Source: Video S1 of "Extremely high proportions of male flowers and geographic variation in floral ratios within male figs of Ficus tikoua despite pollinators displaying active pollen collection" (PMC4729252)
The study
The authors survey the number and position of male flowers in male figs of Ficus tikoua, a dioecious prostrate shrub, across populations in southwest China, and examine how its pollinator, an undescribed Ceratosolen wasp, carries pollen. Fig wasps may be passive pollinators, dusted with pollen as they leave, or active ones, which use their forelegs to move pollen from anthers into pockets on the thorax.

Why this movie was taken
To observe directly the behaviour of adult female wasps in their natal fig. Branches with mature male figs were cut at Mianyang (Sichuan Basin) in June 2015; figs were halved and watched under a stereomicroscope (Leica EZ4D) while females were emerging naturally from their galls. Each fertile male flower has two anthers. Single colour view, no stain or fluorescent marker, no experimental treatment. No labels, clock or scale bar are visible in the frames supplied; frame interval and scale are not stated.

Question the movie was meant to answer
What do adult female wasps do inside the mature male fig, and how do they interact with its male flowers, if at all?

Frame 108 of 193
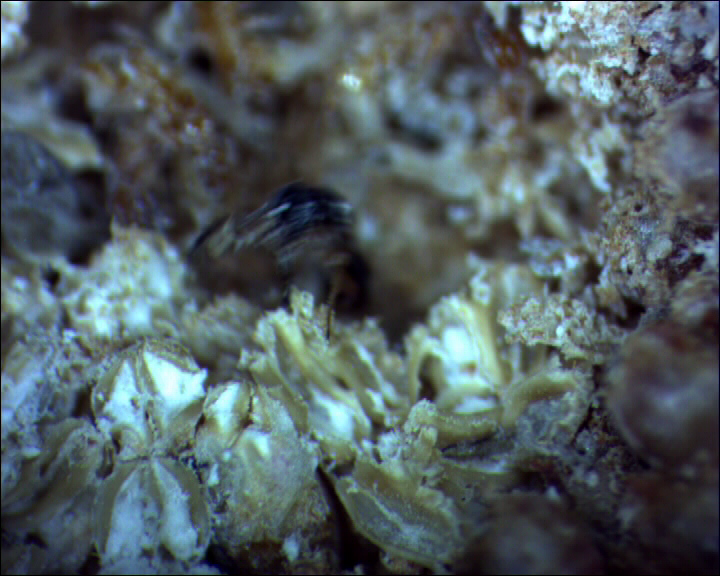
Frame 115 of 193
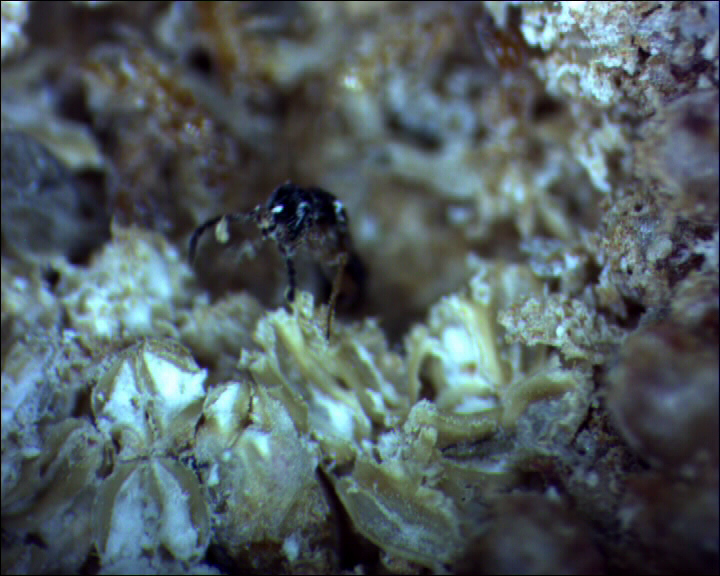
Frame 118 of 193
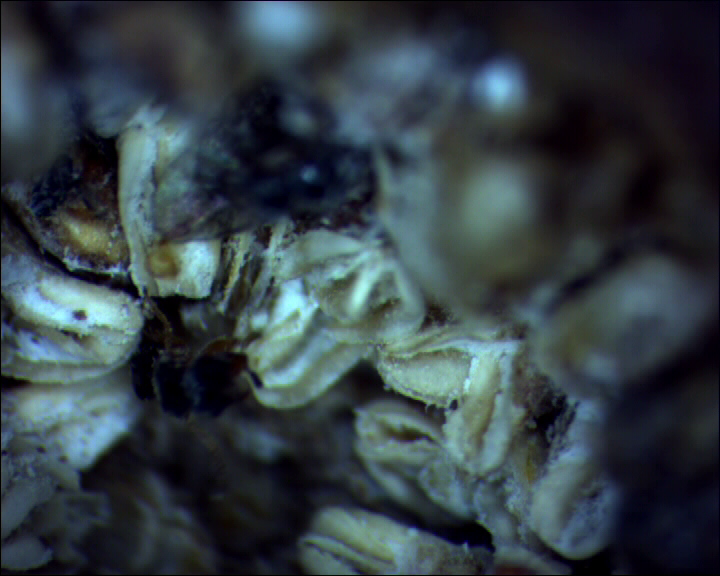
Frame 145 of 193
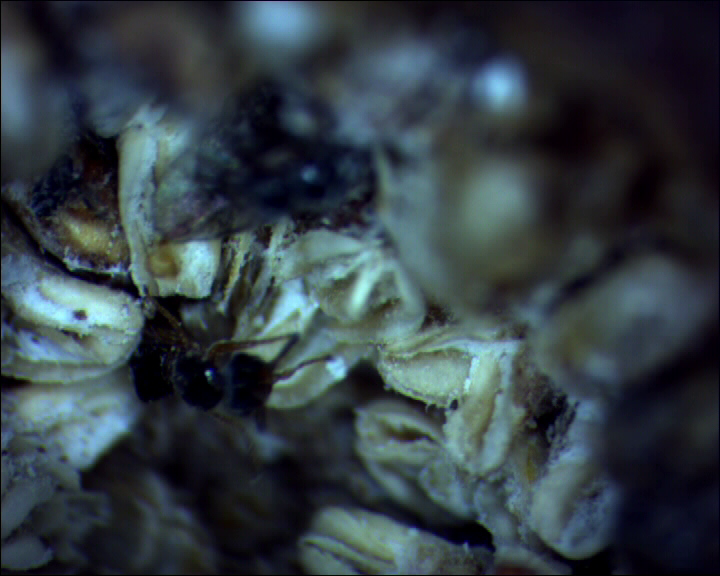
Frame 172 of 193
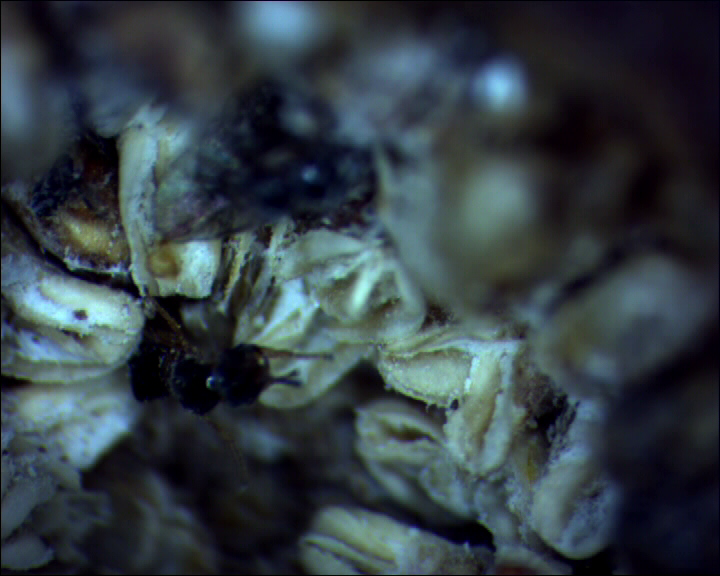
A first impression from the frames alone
A white clump leaves the anther on a front appendage. Frames: white flecks sit where her appendage tips meet the anther (131), her body blurs (136), and a compact bright clump is then held clear of her head at an appendage tip (142-145). Established knowledge: active fig wasp pollinators collect pollen with the forelegs, and described Ceratosolen are active. Inference: this is the most direct evidence in the movie that a female removes material from an anther rather than being dusted. The material comes away as one coherent mass, so the pollen may be cohesive or anther tissue may be torn off with it.

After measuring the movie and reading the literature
Fig wasp limb carries a white clump
One of two filmed female fig wasps moves a compact white lump on the tip of what is probably a foreleg while working at a male flower, which fits the deliberate pollen collection the authors already report, but the film never shows the lump leaving the anther or entering a pollen pocket.

The film does not show a lump leaving the anther. What it shows, in one of two females and in four distinct pictures, is a compact white lump carried on a limb tip beside the anther. 

Pictures are repeated, so frames 131-145 contain only five distinct images. The second female's antenna is already at the anther in the first picture, so whether she arrived carrying material cannot be tested. Whitening near her limb tips is present by 122 and again at 126-130. Picture 133 is blurred. At 137 a discrete lump is out at the crest of the flower; it moves through 141 and 145, comes back toward the head at 149 and is gone at 153. It keeps a diameter of 18-21 pixels, is hardly saturated, and the scene does not drift, so glare or focus is unlikely. The limb is as pale as her leg and lighter than the dark antenna, but widths overlap: a foreleg is likely, not certain.

The missing tests were run where possible. If a visible piece had gone from the surface, the anther should look different afterwards. At the three points where whitening was measured, brightness is the same at the end as at the start (105/104, 149/148, 150/149), and the uncovered surface shows 1-17 dimmed pixels against 271-293 for an implanted loss. That counts against torn surface tissue there. It does not exclude pollen drawn from inside a locule, nor loss under the wasp.

The first female cuts both ways. She works a limb with a small white tip beside the anther in about 12 of 31 pictures, which fits collecting but could be a pale foot. She also has a lump stuck to an antenna in at least 27 of 31, so material adheres without any visible act of collection.

Ordinary active pollen collection remains the best explanation, at about 65%, resting largely on the authors' own evidence: behaviour in 15 male figs, pollen in the pockets of 13 of 15 naturally emerged females, and pockets and combs in 38 of 38. Moving debris already present is the main rival, about 25%. Cohesion is not surprising: in actively pollinated Ficus citrifolia adhesive material partly joins the grains. 

The behaviour is in the source paper; the lump itself is not described in the passages read, nor in the four figures, and the supplementary images could not be displayed. The second movie is too coarse to test it. Pollen content, origin in this anther and pocket loading are untested. Collecting a female holding a lump would settle the first.

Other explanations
1. Material already on her, or loose debris in the cut fig, being groomed or moved: about 25%. For: female 1 carries a clump on an antenna in at least 27 of 31 pictures; no pre-contact view; unchanged anther surface; figs were halved. Against: whitening grows at her limb tips in 122-130, and no compact clump is visible on her in 118. 
2. Torn anther wall as the main content (overlaps with others): about 15%, lowered after a check found no lasting loss in the tested surface. For: one coherent mass; by a rough unscaled inference (thorax about 60 px by eye, about 490 um in Fig 4) it is about 160 um, large for pure 8.5 x 7.1 um pollen. The left part of the anther under the wasp is untested. 
3. Clump on an antenna rather than a foreleg: about 20% (overlaps). For: limb projects from under the head, looks elbowed, and the widths overlap; female 1 has an antennal clump. Against: limb brightness matches the leg, not the dark antenna. 
4. Glint, focus or codec artefact: under 3%. Stable size over 4 pictures while position changes, little saturation.

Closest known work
PMC4729252 (source, opened): nearest; same film and same conclusion of active collection. Left over: only the description of the lump. 
PMC13164637 (opened): in actively pollinated Ficus citrifolia, adhesive material coats and partly joins pollen grains; makes cohesive pollen ordinary, but another species, by microscopy, not behaviour. 
PMC3900511 (opened at keywords): active wasps collect pollen from anthers and store it in pockets; no clump. 
PMC4256256, PMC10511832: seen in search only, not opened. 
Eight searches found no paper on clump handling; older behaviour papers outside the open corpus could not be checked.

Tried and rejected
Tests the claim needs: (a) departure from the anther: not recorded; (b) no clump before contact: cannot be run, the shot starts at contact; (c) lasting loss at the source: run with an implanted positive control, came out against loss in the uncovered surface; the area under the wasp is untested; (d) pollen content: cannot be run; (e) transfer to the thorax: not visible in 153-187, lost near the head. 
The first loss test was confused by the wasp and her shadow, hence the repeat. A bright thoracic spot (249 at 187) sits on shiny cuticle from 137 on and is read as reflection. A pale patch on the head (149-187) is unidentified. Automatic tracking of female 1's clump mixed in background, so a check counts by eye. A thorax-width profile was unusable. 
Correction: an earlier draft said no white material was visible at 122; a check shows a brighter patch there.

